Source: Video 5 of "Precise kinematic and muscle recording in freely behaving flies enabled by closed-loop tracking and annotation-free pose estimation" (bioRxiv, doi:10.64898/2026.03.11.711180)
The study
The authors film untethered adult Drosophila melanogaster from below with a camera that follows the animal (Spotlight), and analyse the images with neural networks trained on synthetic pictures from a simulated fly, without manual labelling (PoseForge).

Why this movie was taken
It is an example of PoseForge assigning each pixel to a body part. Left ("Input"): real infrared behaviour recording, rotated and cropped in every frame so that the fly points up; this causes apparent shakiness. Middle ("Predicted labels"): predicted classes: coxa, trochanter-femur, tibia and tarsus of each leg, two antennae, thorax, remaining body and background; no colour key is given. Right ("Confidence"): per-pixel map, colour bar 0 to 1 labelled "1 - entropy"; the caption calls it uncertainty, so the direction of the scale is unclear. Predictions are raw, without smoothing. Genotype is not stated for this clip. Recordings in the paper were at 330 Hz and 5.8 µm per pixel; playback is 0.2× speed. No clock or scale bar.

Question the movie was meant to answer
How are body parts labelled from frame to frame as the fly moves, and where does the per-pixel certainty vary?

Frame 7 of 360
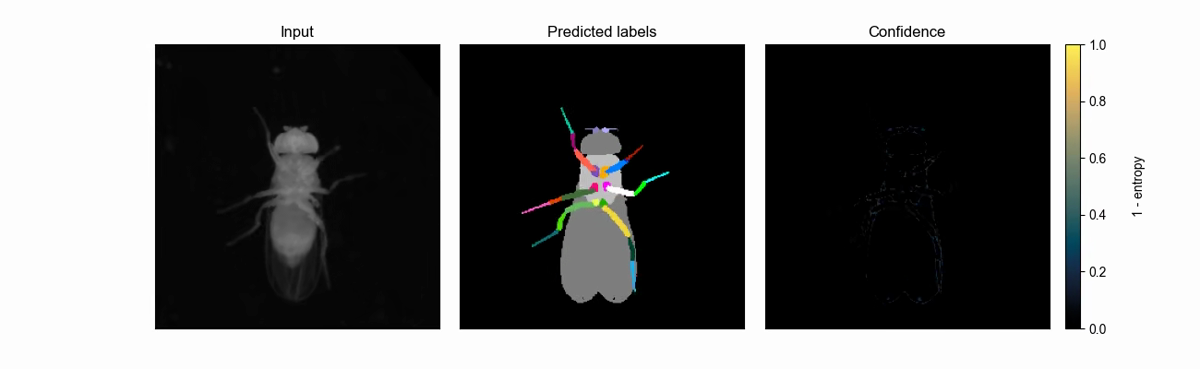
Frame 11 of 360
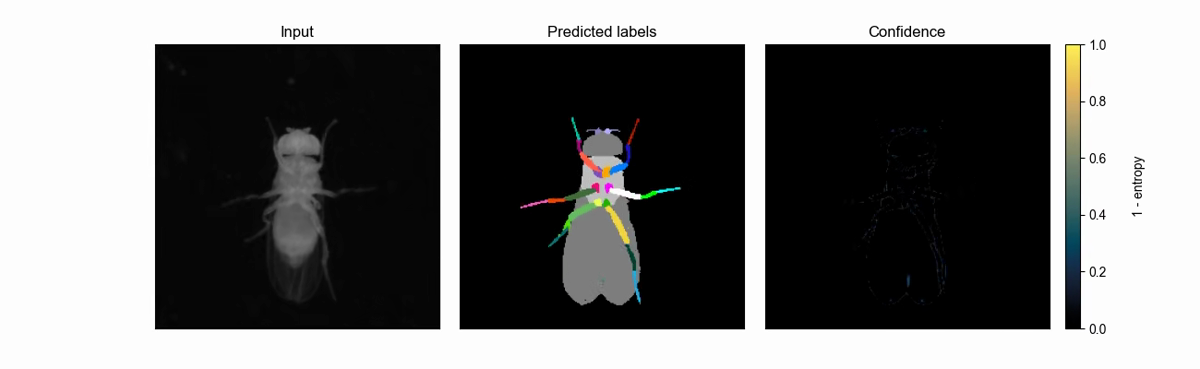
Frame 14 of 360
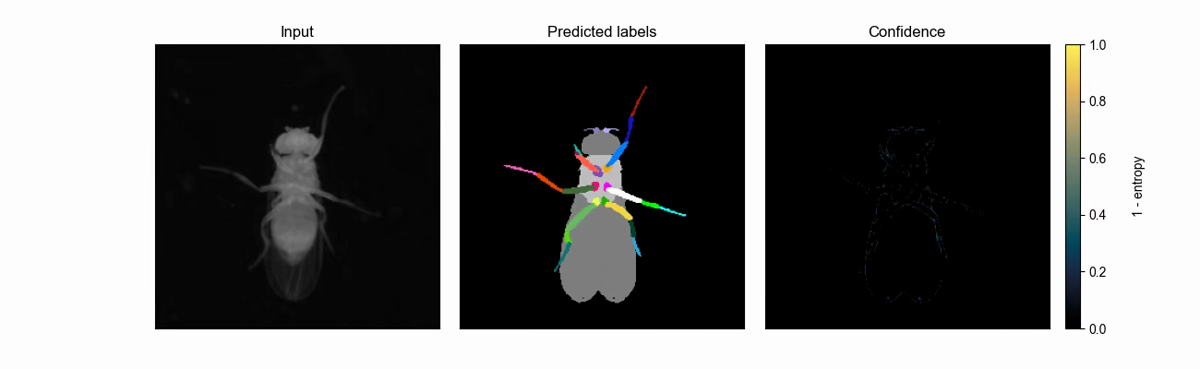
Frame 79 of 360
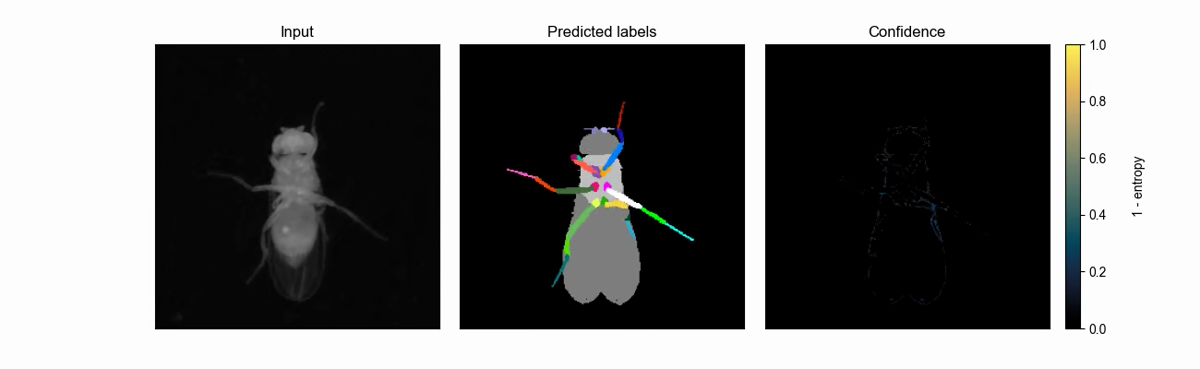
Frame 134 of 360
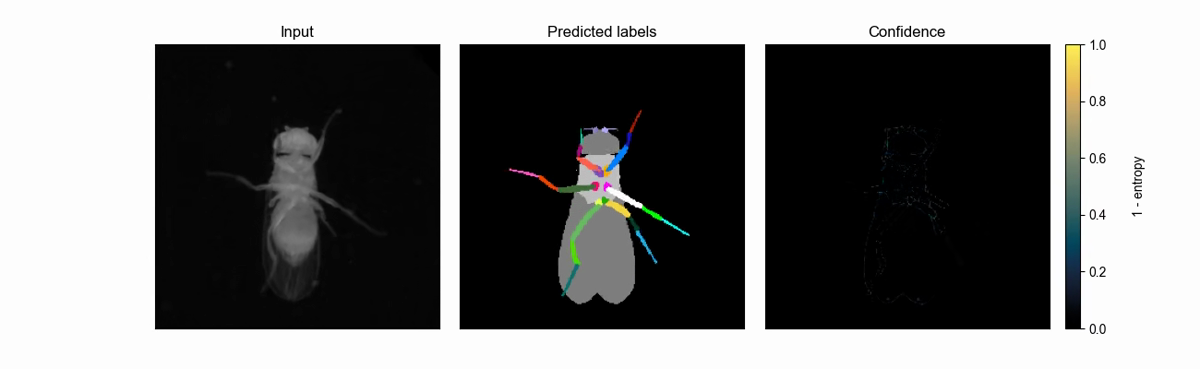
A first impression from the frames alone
The fly may walk partly sideways, with its travel direction offset from its body axis. Seen: one speck lies ahead of the fly at frame 62, beside the thorax at 72, over the abdomen at 79 and further back at 83. Between 72 and 83 it drifts toward the formerly wide-sweeping side by roughly a quarter of its rearward travel (read by eye from the contact sheets), while the thorax stays put in the crop. Inference: the yaw reported for this stretch should push a point behind the thorax the other way, so the drift suggests real sideslip. A sustained slip would also explain why one front foot repeatedly ends stance splayed outward (62, 113, 124, 247, 288, 318, 329) while the other folds in over the head (52, 113, 134, 298), without a sustained turn. The notes listed sideslip only as one option. It could reflect an individual left-right bias or a small error in the body axis used for rotation.

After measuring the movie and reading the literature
Fly slips sideways into turns, not on straights
The fly's front body does move sideways during frames 62-83, but this accompanies a 30-degree turn and goes the other way in opposite turns; on straight stretches the average sideways drift is zero within about 4 degrees, and the link between side motion and turning is already described for walking flies.

A walking fly need not travel exactly where its body points. The first reader saw a floor speck drift sideways and proposed that the animal habitually walks partly sideways. The drift is real; the habit is not supported.

After every frame was realigned to the fly's body, the speck moves about 19 px sideways for 88 px rearward between frames 72 and about 83. A second speck keeps a constant distance to it, so the pair gives the fly's motion over the floor. The fly was turning: 30 degrees toward image left in frames 61-80, and the edge of the original recording rotates in agreement. The thorax nevertheless slid 46 px sideways for 162 px forward. The reader was right that rotation alone would carry the speck the other way.

The slip is directed into the turn. This holds in 14 of 15 turning blocks of the clip and 29 of 31 of Video 6, a separate sequence that may show the same fly. Sideways motion follows yaw with r=0.83 and 0.85 and no intercept. When yaw is taken from the recording edge instead of the specks, the relation remains, r=0.77-0.81 in 21 blocks, with a shallower slope. The body therefore rotates about a point somewhere in the abdomen, placed only roughly.

On straight stretches the mean slip is 0.4 degrees (interval -2.6 to 3.8, 20 blocks), with 10 blocks to each side. Single blocks are noisy, and 7 of 20 exceed 7 degrees, so brief slips are not excluded. A sustained slip of the proposed size is. A tilted alignment axis fails too: the tilt is under 1 degree and cannot change sign with the turn.

The front-foot asymmetry is present: 37 px from the midline on one side (17 steps) against 22 px on the other (13 steps) in straight walking. Mean slip is then near zero, so slip does not explain it. The foot outside a turn splays further. The source of the constant offset is untested.

The source paper does not report slip in the text and figures examined; its heading comes from velocity, which hides it. The literature has it: lateral and rotational velocity are described as highly correlated in steering flies (PMC12778575), and crab-walking is discussed in a large population (PMC6598772). This is a correct observation with a known explanation. Its leg mechanics were not tested.

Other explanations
1. Sustained individual sideslip (the reader's main proposal): about 0.03. Against: straight mean 0.4 deg (CI -2.6 to 3.8, n=20 blocks), 1.2 deg by edge yaw (n=12), 10 of 20 blocks to each side, and the opposite sign in right turns. For: a bias below about 4 deg would escape.

2. Error in the rotation axis: about 0.02. Against: mean midline tilt only about 0.8 deg, and a constant offset cannot change sign with turn direction. For: per-frame jitter of 0.9 deg, which was removed.

3. Rotation alone, without lateral travel: about 0.02. Against: a left turn swings points behind the thorax toward image left, yet the speck moved right; the two-speck fit gives 46 px of lateral thorax travel. The reader's sign argument is correct.

4. Slip explains the front-foot asymmetry: about 0.05. Against: the difference remains in straight steps (n=17 and 13) where mean slip is near zero. Turning adds to it: the foot outside the turn splays more (r=0.53 image right, -0.55 image left).

5. Tracking artefact: about 0.05 for the relation, higher for single blocks. The first pass failed in frames 32-48 and 70-90; after ghost removal, cumulative yaw still drifts 10-20 deg from the edge in places, although blockwise yaw agrees (r=0.95, slope 0.85).

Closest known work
Nearest: PMC12778575 (Fine-grained descending control of steering in walking Drosophila; passages opened). Same: Methods state that rotational and lateral velocity were overall highly correlated and that steering generally involves concerted changes in both. Differs: many flies, neural recordings; no zero-slip point in the passages read. What is left as new here is only a rough location of that point in one or two sequences, which is a description, not a discovery.

PMC6598772 (The manifold structure of limb coordination, eLife 2019; passages opened). Same: forward, lateral and yaw velocities of free walkers with joint distributions, crab-walking discussed, no population handedness, forelimb step direction changes with turning. Differs: population data at 150 frames/s. The returned passage breaks off before naming fully when crab-walking predominates.

PMC4897781 (Generative rules of Drosophila locomotor behavior; passages opened). Same: in walking intact flies direction of progression changes first and trunk orientation follows with a small angular interval. Differs: cocaine transitions, no leg resolution.

PMC4205811 (Saccadic body turns; passages opened). Same: thrust, slip and yaw measured during walking turns. Differs: no slip-yaw relation in the passages read.

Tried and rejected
Registration without body realignment was noisy. A first smoothed solution locked onto static codec ghosts in frames 32-48 and 70-90, so low-amplitude detections fixed in the crop were removed. Finding the main clip inside Video 6 by image correlation gave no consistent time mapping, so Video 6 is treated as a separate sequence. Front-foot asymmetry in Video 6 was only viewed: the same pattern, but in a sustained turn, so undecided. Video 1 was viewed, not measured. The claim that the fly pivots about the abdomen tip was dropped: that holds for frames 61-80 only, and the edge-based test places the point further forward.

